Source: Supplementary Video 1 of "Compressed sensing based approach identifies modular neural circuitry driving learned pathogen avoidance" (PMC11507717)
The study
The authors place adult C. elegans on small lawns of bacteria, either pathogenic Pseudomonas aeruginosa PA14 or non-pathogenic E. coli OP50, film them for many hours, and use optogenetics and calcium imaging to ask which neurons affect their behaviour.

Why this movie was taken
It is one of three clips of the basic lawn assay, listed as taken 2, 8 and 14 h into the assay; this one should be the 2 h clip. In the assay, ten one-day-old hermaphrodites grown on OP50 are put on a lawn on NGM agar, surrounded by a ring of filter paper. The lawn is presumably PA14, but the caption does not say; no genotype is given. Greyscale, single panel, no fluorescent marker. The printed clock runs from 0.0 to 3.5 min over 36 frames, about 0.1 min apart; it counts from the start of the clip. No scale bar.

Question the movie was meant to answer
Where are the worms relative to the lawn, and how do they move, at this stage of the assay?

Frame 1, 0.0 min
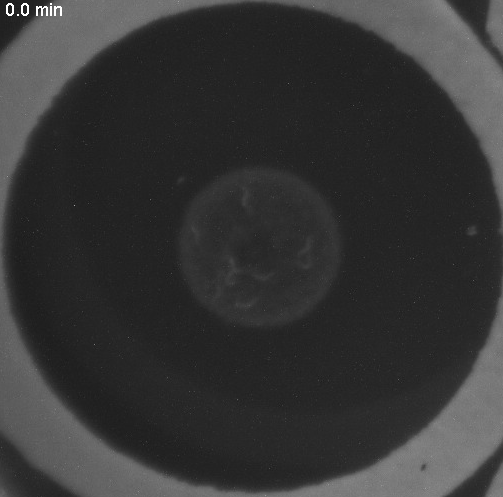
Adult C. elegans hermaphrodites are feeding animals faced here with a single food patch, and nearly all that can be made out are on it: about eight or nine curved bodies lie inside the lawn, and none is recognisable on the bare agar, although ten were placed and faint or overlapping animals are hard to count. The lawn scatters more light at its margin, probably because bacteria are thicker there, yet the worms are spread through the interior as well as toward the edge.

A worm crawls by passing dorsoventral bends along its body while its pharynx pumps in bacteria. In other work, chemosensory neurons that detect bacterial odours and metabolites, together with oxygen- and CO2-sensing neurons, influence whether it stays or leaves. PA14, presumably the lawn here, typically attracts naive worms at first; over hours, infection and its metabolites, through immune and neuroendocrine signalling and learning, promote avoidance. The filter-paper ring helps confine any worm that leaves.

The assay therefore asks when occupancy gives way to leaving. At this presumed 2 h stage, the population is still on the lawn. The gentle body bends are compatible with crawling or with dwelling while feeding; one frame cannot separate these, or show whether any aversion has begun.

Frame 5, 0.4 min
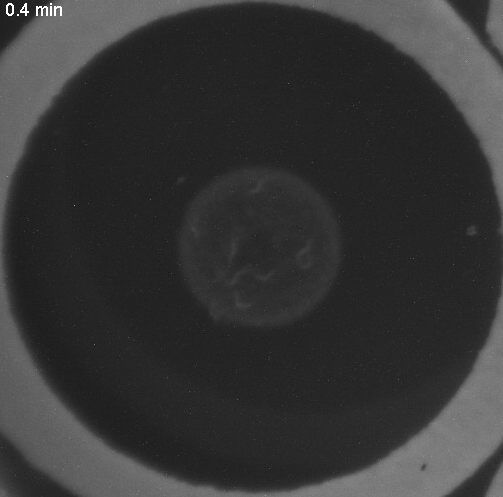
The worms are mixing local dwelling with short bouts of crawling, and the population stays on its food. The animal nearest the top margin first slips slightly inward, then swings its body round and advances, ending roughly two thirds of a body length closer to the edge after about 24 s, a slow pace that fits feeding on food. Two touching worms in the interior draw apart, while their neighbour and the pair across the lawn mostly flex in place.

One worm crawls from the interior to the lower-left margin, where the lawn edge now bulges outward. Probably its leading end is pushing across the boundary, though the body is too faint there to confirm an exit. On many lawns, worms that sense the edge reverse or turn back, so this could be an exploratory probe rather than avoidance. Motor neurons and body-wall muscle generate these bends; which sensory cues drive the edge visit cannot be read here.

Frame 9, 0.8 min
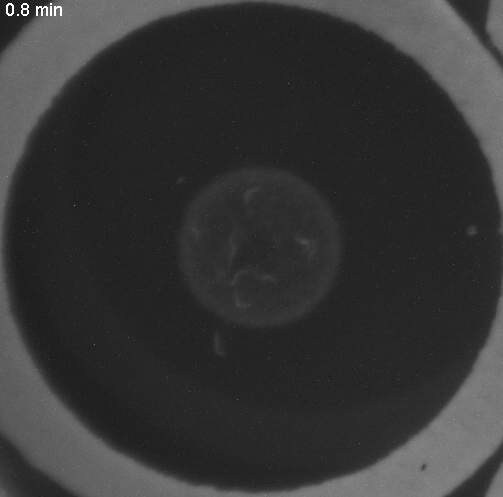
One worm has now left the food: the animal at the lower-left margin slides out and crawls onto bare agar, its whole body clear of the lawn by 0.7 min. It crosses slowly and then picks up pace, its leading end gaining about a fifth of a body length in the first 6 s and almost half a body length in the 6 s before it comes free. It never visibly backs up, so the edge did not trigger a reversal, the commonest response of worms whose head pokes past an OP50 lawn edge (PMC10752585). In other work, sustained forward runs depend on premotor neurons such as AVB driving motor neurons, while AVA activity promotes reversal. The lawn outline is smooth again behind it.

Its leading end, probably the head, then bends sharply sideways, perhaps sampling or starting to turn back. One exit may be exploration as easily as early aversion.

The rest stay. The worm near the top margin noses slightly closer to the edge until about 0.6 min, then draws back inward by roughly two thirds of a body length, so another edge visit ends without an exit. The touching pair across the lawn loosens its loop into a branched shape. The others mostly flex in place, consistent with dwelling on food.

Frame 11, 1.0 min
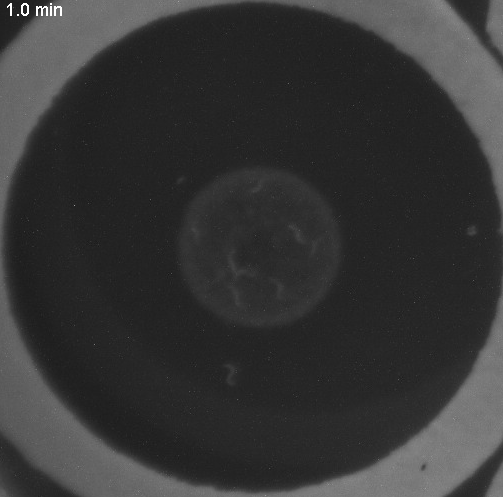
The worm that left keeps going, and speeds up. It covers a little more than one body length in about 12 s, against about one body length in 24 s while crossing the margin, and ends well over a body length from the food. Its sideways head bend was not the start of a return: the bend passes back along the body as the animal advances, and the body ends S-shaped, still heading outward. In other work, contact with bacteria slows crawling partly through dopamine neurons, so losing that signal probably contributes to the faster run. That does not separate exploration from aversion.

No second worm leaves. The animal near the top margin reverses its earlier inward shift and moves back toward the edge, while one of the pair across the lawn crawls inward and loosens contact. Two interior worms meet and a third moves outward, so feeding animals are crawling as well as dwelling.

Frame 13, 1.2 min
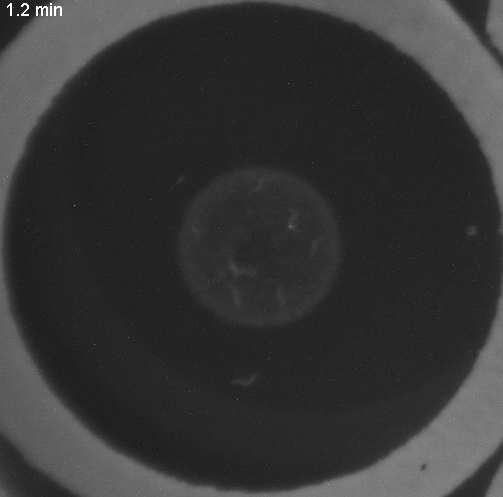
The worm off the lawn stops heading outward and turns. Within about 6 s its body swings from pointing away from the food to lying roughly parallel to the lawn edge, and over the next 6 s it advances only a fraction of a body length, with its probable head bending back toward the lawn. The faster outward run was therefore short-lived. In other work, worms just off food reorient often in a local search, with AWC and AIB promoting turns and SMD and RIV helping shape them. Falling bacterial odour could prompt this turn, but a spontaneous reorientation would look the same, and a brief reversal could fall between frames.

No other worm leaves. In the pair across the lawn, one animal crawls about half a body length inward and toward the top, ending the contact. Two touching interior worms separate and then meet again, while a neighbour straightens and shifts slightly outward. The others mainly flex in place.

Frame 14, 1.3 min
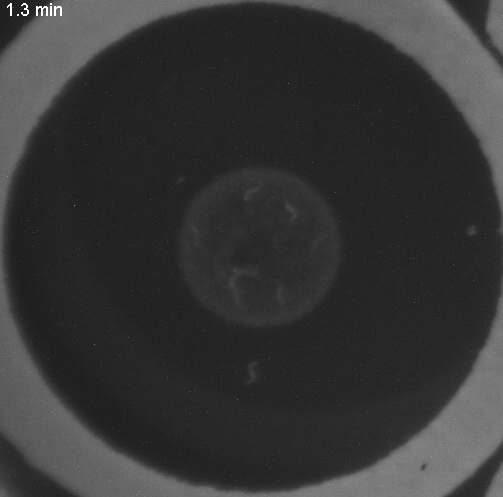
The worm off the lawn turns back toward the food. In about 6 s its body swings from nearly parallel to the lawn edge to pointing at it, with its probable head nearest the bacteria. It advances roughly half a body length and is still more than one body length short of the edge. The body follows the earlier head bend as an open S, which favours steering during forward crawling over a deep omega turn, though a brief reversal or coil could fall between frames. In other work, worms re-approach food when AWC and other chemosensory neurons bias head bending and turn timing. Attraction to lawn odour is therefore plausible, but random local search could give the same heading. This turn weakens the case for strong aversion in this animal.

On the lawn, the worm near the top margin crawls inward again and another nearby shifts slightly toward the edge. The touching interior worms now join their neighbour in one chain, where individual bodies are hard to separate.

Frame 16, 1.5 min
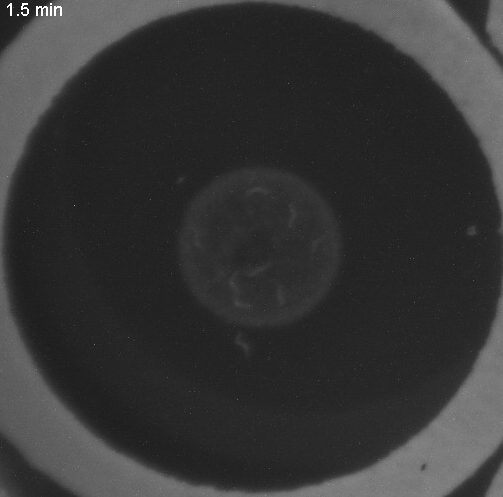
The worm off the food keeps returning, now crawling about one body length in 12 s and ending with its probable head less than half a body length from the lawn edge. That is close to its outward speed, so it has not visibly slowed before contact. Midway its body bends into a tight hook with the leading end swung to one side, then opens into a shallow S pointing at the bacteria. This fits a large head swing corrected as the forward wave continues. Known odour-guided steering works this way, with AWC and AIY influencing head-bending neurons such as SMB. Sustained approach makes guidance by lawn cues more plausible than in the last note, but a chance run is not excluded. Re-entry has not happened yet.

On the lawn, one worm straightens and slides out of the interior chain, leaving at least one neighbour behind. The worm near the top margin arches and shifts slightly along the edge, and nobody else leaves.

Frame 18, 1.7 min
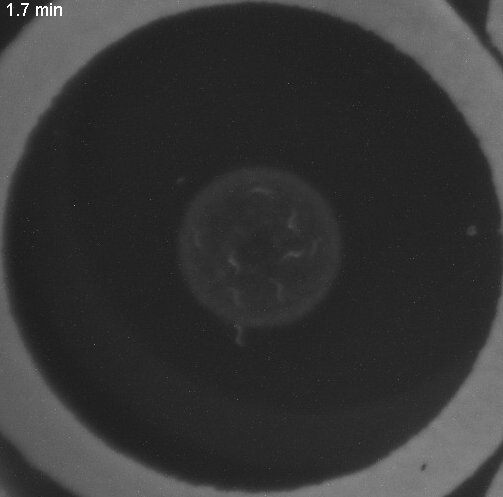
The returning worm reaches the food and slows. It advances roughly a third of a body length in the first 6 s, bringing its probable head to the lawn edge, where the tip hooks along the margin. Over the next 6 s it barely advances, though its body straightens slightly. Most of the body is still on bare agar, so re-entry is incomplete. In other work, dopamine neurons, especially the dorsal CEP pair, respond as worms enter bacteria and slow crawling (PMC4872038). That could explain a stop at contact, but the animal might also be sampling odours or hesitating, and one stop cannot distinguish these.

Inside the lawn, the worm that left the interior chain crawls about one and a third body lengths toward the animal near the far edge, going faster in the second 6 s than in the first. Contact with food therefore does not hold every worm slow, which weakens my earlier suggestion that losing bacterial contact sped up the worm that left. The two remaining touching worms separate as one crawls inward and the other follows more slowly. No further worm leaves.

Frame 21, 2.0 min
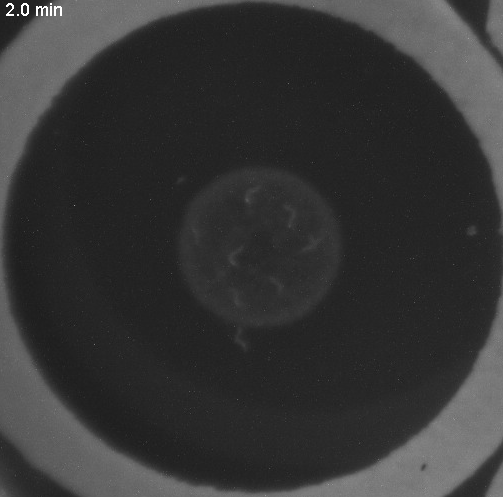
The returning worm stalls at the lawn edge instead of going in. Over about 18 s its probable head stays at or just outside the bacteria, while its trailing end shifts outward by a small fraction of a body length and its body kinks more sharply. It is therefore bending without forward progress, perhaps backing up slightly. The stop in the last note was thus not a brief slowing on the way in. In other work, worms at a lawn edge may pause and sample with the head, and AVA-driven reversals can hold them back; hesitation over PA14 cues is possible, but so is ordinary food-contact slowing.

On the lawn, the worm crawling toward the far edge meets its neighbour within 6 s, aligns with it end to end, then slows as the two form a branched contact. The worm near the top margin stays arched, then swings one end inward late in the interval. Two interior worms bend or edge inward, the rest dwell, and none leaves.

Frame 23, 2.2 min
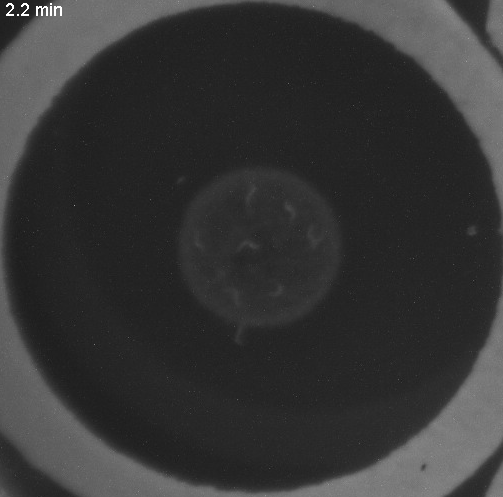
The worm stalled at the lawn edge resumes crawling and pushes its front into the food. During the first 6 s it barely moves, its trailing half still bent on the agar. Over the next 6 s the trailing end is drawn in by about a fifth of a body length, the kink opens, and roughly a third less of the body remains outside. Its front end probably now lies within the margin, where lawn scatter hides it. The stall was therefore not a complete refusal, but a single forward step cannot show whether the worm is accepting the bacteria or only probing them with its head. In other work, a shift from reversal-promoting AVA activity back to AVB-driven forward movement produces such restarts; nothing here reports either neuron.

Inside the lawn, the central worm straightens and crawls about two thirds of a body length inward, then arches. The pair near the far edge stays in contact, their branched shape opening into a loop. The worm near the top margin uncurls in place, the others mostly flex, and none leaves, so the population still favours the food.

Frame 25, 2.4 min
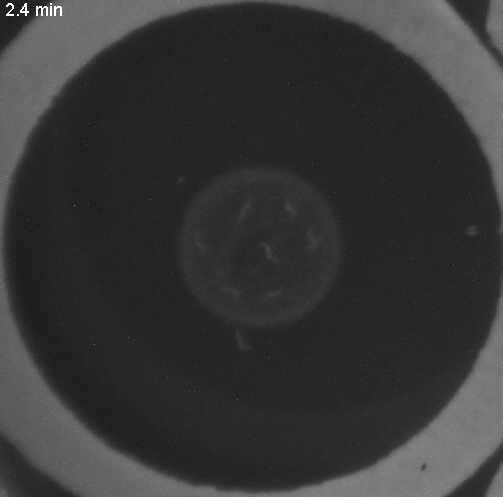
The worm at the lawn edge reverses its re-entry. Over about 12 s it slides outward rear end first by roughly a third of a body length, most of it in the first 6 s, until its probable head is just off the bacteria and its rear bends sideways on the agar. The entry was therefore a brief, shallow probe. Backing up along its own line fits a reversal, which in other work is driven by AVA, AVD and AVE acting on A-type motor neurons; worms trained on P. aeruginosa need these interneurons to back away from it (PMC9548130). The trigger is unclear: aversive PA14 cues sensed at the head are possible, but so are a spontaneous reversal or contact with the thick margin.

On the lawn, the central worm straightens, crawls most of a body length across the interior and turns toward the lower margin. The worm near the top margin moves about two thirds of a body length inward. The pair near the far edge stays in contact, others mainly rebend, and no other worm leaves, so any hesitation is still confined to one animal.

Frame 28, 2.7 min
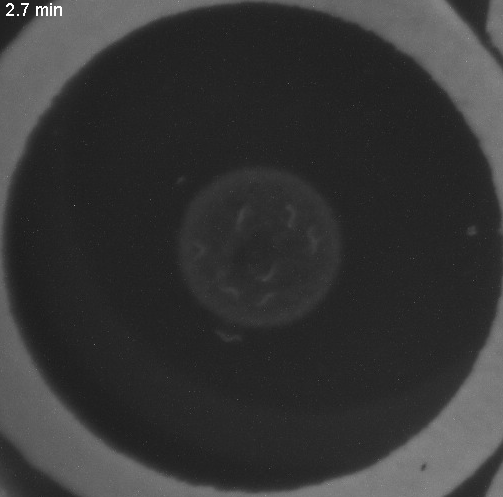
The worm off the food follows its reversal with a turn, and now lies along the lawn instead of facing it. Within about 6 s its probable head swings aside until the body arches; by 12 s most of the body lies roughly parallel to the edge as a shallow wave. The end that had faced the bacteria leads this swing, supporting its identification as the head. Reversal then reorientation is a known escape and search sequence: AVA-driven backing gives way to head and neck bending through neurons such as RIV and SMD. The worm then creeps only a fraction of a body length, staying close to the edge, so it avoids re-entry for now without running away. Aversion and continued edge sampling both remain possible.

On the lawn, the central worm crawls most of a body length toward the lower margin and curves. The pair near the far edge stays in contact, the others mainly flex, and none leaves.

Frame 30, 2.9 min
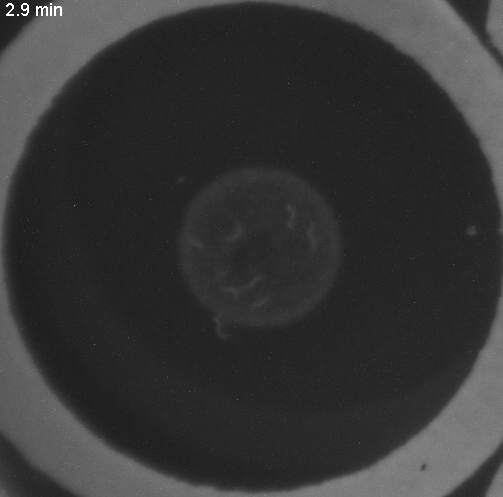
The worm off the food gives up its path along the edge and makes a second approach to the bacteria. Within about 6 s its probable head swings toward the lawn and reaches the margin. Over the next 6 s the hooked body opens into an S pointing inward, but it gains only a fraction of a body length and most of it is still on agar. The last reversal and turn therefore did not start a retreat, which weakens strong aversion and fits repeated sampling of the edge. In other work, AWC and AIY signals bias head bending through SMB and SMD, so lawn odour could guide this turn, though so close to the edge chance could bring it back too. It slows at contact again, as on its first return, and may stall or enter.

On the lawn, the central worm crawls up to a neighbour until they touch end to end. Another, coming from nearer the top margin, crawls inward by more than half a body length at an even pace. The worm near the left margin moves toward the edge but stays inside. The rest mainly flex, and no other worm leaves.

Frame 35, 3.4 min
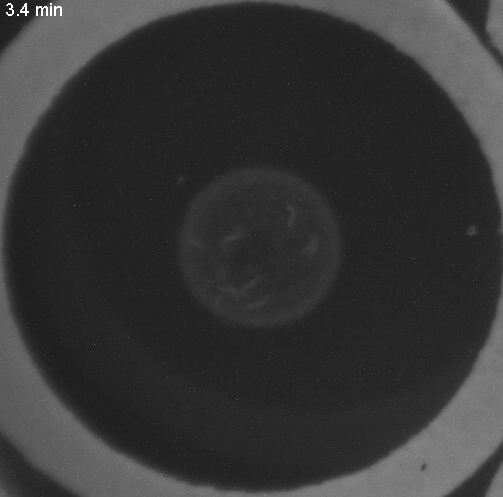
The worm that left completes its return to the food, so no animal is now recognisable on bare agar. It straightens at the edge and slides in head first: roughly half its body remains outside by 3.1 min, only a tip by 3.2, and by 3.4 min the lawn margin is smooth again. That is most of a body length in about 24 s, with no visible backing up, close to the pace of its exit. It enters almost exactly where it left and comes to lie, faint but traceable, just inside the margin with its front end close to a feeding neighbour. In other work, such sustained forward movement reflects AVB-driven B-type motor neurons with AVA quiet. Acceptance on the second try, after about 2.5 min outside, favours exploration with edge sampling over lasting aversion, though it may leave again.

On the lawn, an interior worm stretches toward the animal near the left margin until they almost touch, then draws back. The pair near the far edge goes from a long chain to a compact branched contact. The central worm keeps touching its neighbour, and the others flex with small shifts, consistent with dwelling on food.

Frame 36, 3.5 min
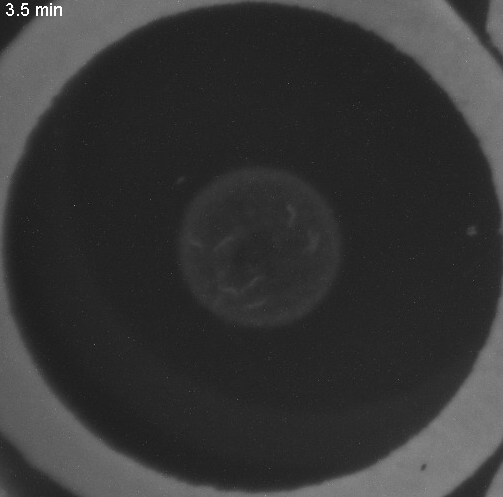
The worms stay on their food and mostly dwell in this last 6 s, with no animal recognisable on bare agar. One interior worm straightens and slides about a third of a body length toward the animal near the left margin. The touching worms in the lower lawn hold their contact, the pair near the far edge rebends in place, and the rest flex slightly. The returned worm lies faintly visible just inside the margin, close to a neighbour, and barely moves, so its re-entry holds, though only for these few seconds.

Over the clip, occupancy stays high, with one excursion of about 2.5 min that ends in return. In other work, serotonin favours dwelling on food and PDF signalling favours roaming, so the mix of local flexing and short crawls probably reflects that balance. Sampling the edge and then accepting the food argues against strong, population-wide avoidance at this presumed 2 h stage. Early aversion in single animals remains possible, and without an OP50 comparison this exit cannot be tied to pathogen sensing.

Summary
Adult C. elegans must choose repeatedly between staying on bacteria and searching elsewhere. Sensory neurons reading odours, gases and touch bias command and head motor circuits, which switch the animal between dwelling, crawling, reversing and turning. In this clip most worms stay on the lawn throughout, flexing in place or crawling about a body length or more. One near the top margin noses toward the edge and draws back twice without leaving (0.0–1.3 min).

One animal makes an excursion. It reaches the margin by 0.3–0.4 min, is clear of the lawn by 0.7 min and crawls faster until 1.0 min. It turns at 1.0–1.3 min, about two body lengths out, and touches the edge at 1.6–1.7 min. There it stalls until 2.1 min, pushes its front in at 2.2 min, backs out by 2.4 min and turns along the edge by 2.7 min. Its second approach begins at 2.8–2.9 min, and by 3.4 min the worm is back inside, lying just within the margin. Known circuits (AVA for reversal, AVB for forward runs) could produce this sequence, but no neural activity was recorded here.

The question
The movie largely answers this. Nearly all recognisable worms occupy the lawn (0.0, 1.2, 1.7, 2.7 and 3.5 min), mixing local flexing with short crawls. One animal is seen outside (wholly or partly, 0.4–3.3 min; clear at 1.2 and 2.7), and it returns by 3.4 min. Strong population-wide avoidance is therefore not evident. Nine worms can be followed; a tenth may be hidden or absent. The companion clips seem to show the same plate: about half of nine worms are off or at the edge in the second, and essentially all nine are off in the third, so this clip fits the early, 2 h stage. Such evacuation fits PA14, which over 90% of worms leave by 20 h in other work (PMC11063628), but the lawn species is unconfirmed and no clip is identified as an OP50 control. On OP50, worms leave about once per 95 min and usually return within 1–2 min (PMC10752585), so one exit in about 30 worm-minutes need not reflect pathogen sensing.

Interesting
1. The wandering worm leaves without a visible reversal but hesitates and backs out on return (1.7–2.4 min). Entry and exit may be controlled separately, with re-entry more sensitive to early aversion. The sequence is clear, its meaning uncertain: one animal. Score many crossings on PA14 and OP50, with AVA calcium imaging.

2. The same worm turns back only about two body lengths out and, after a first try nearly a body length along the edge, re-enters almost exactly where it left. Odour steering, local search or a cue left on its own track could explain this; I favour none strongly. Compare return headings and crossing points with simulated random search, and in worms with AWC or AIY silenced.

3. Two worms near the far edge stay in contact from about 1.8 to 3.5 min while bending. They could be sharing thick, low-oxygen bacteria or responding to each other, or simply dwelling side by side. Contact is fairly clear, attraction doubtful. Compare contact durations with chance at different oxygen levels, and in npr-1 mutants, which aggregate in other work.

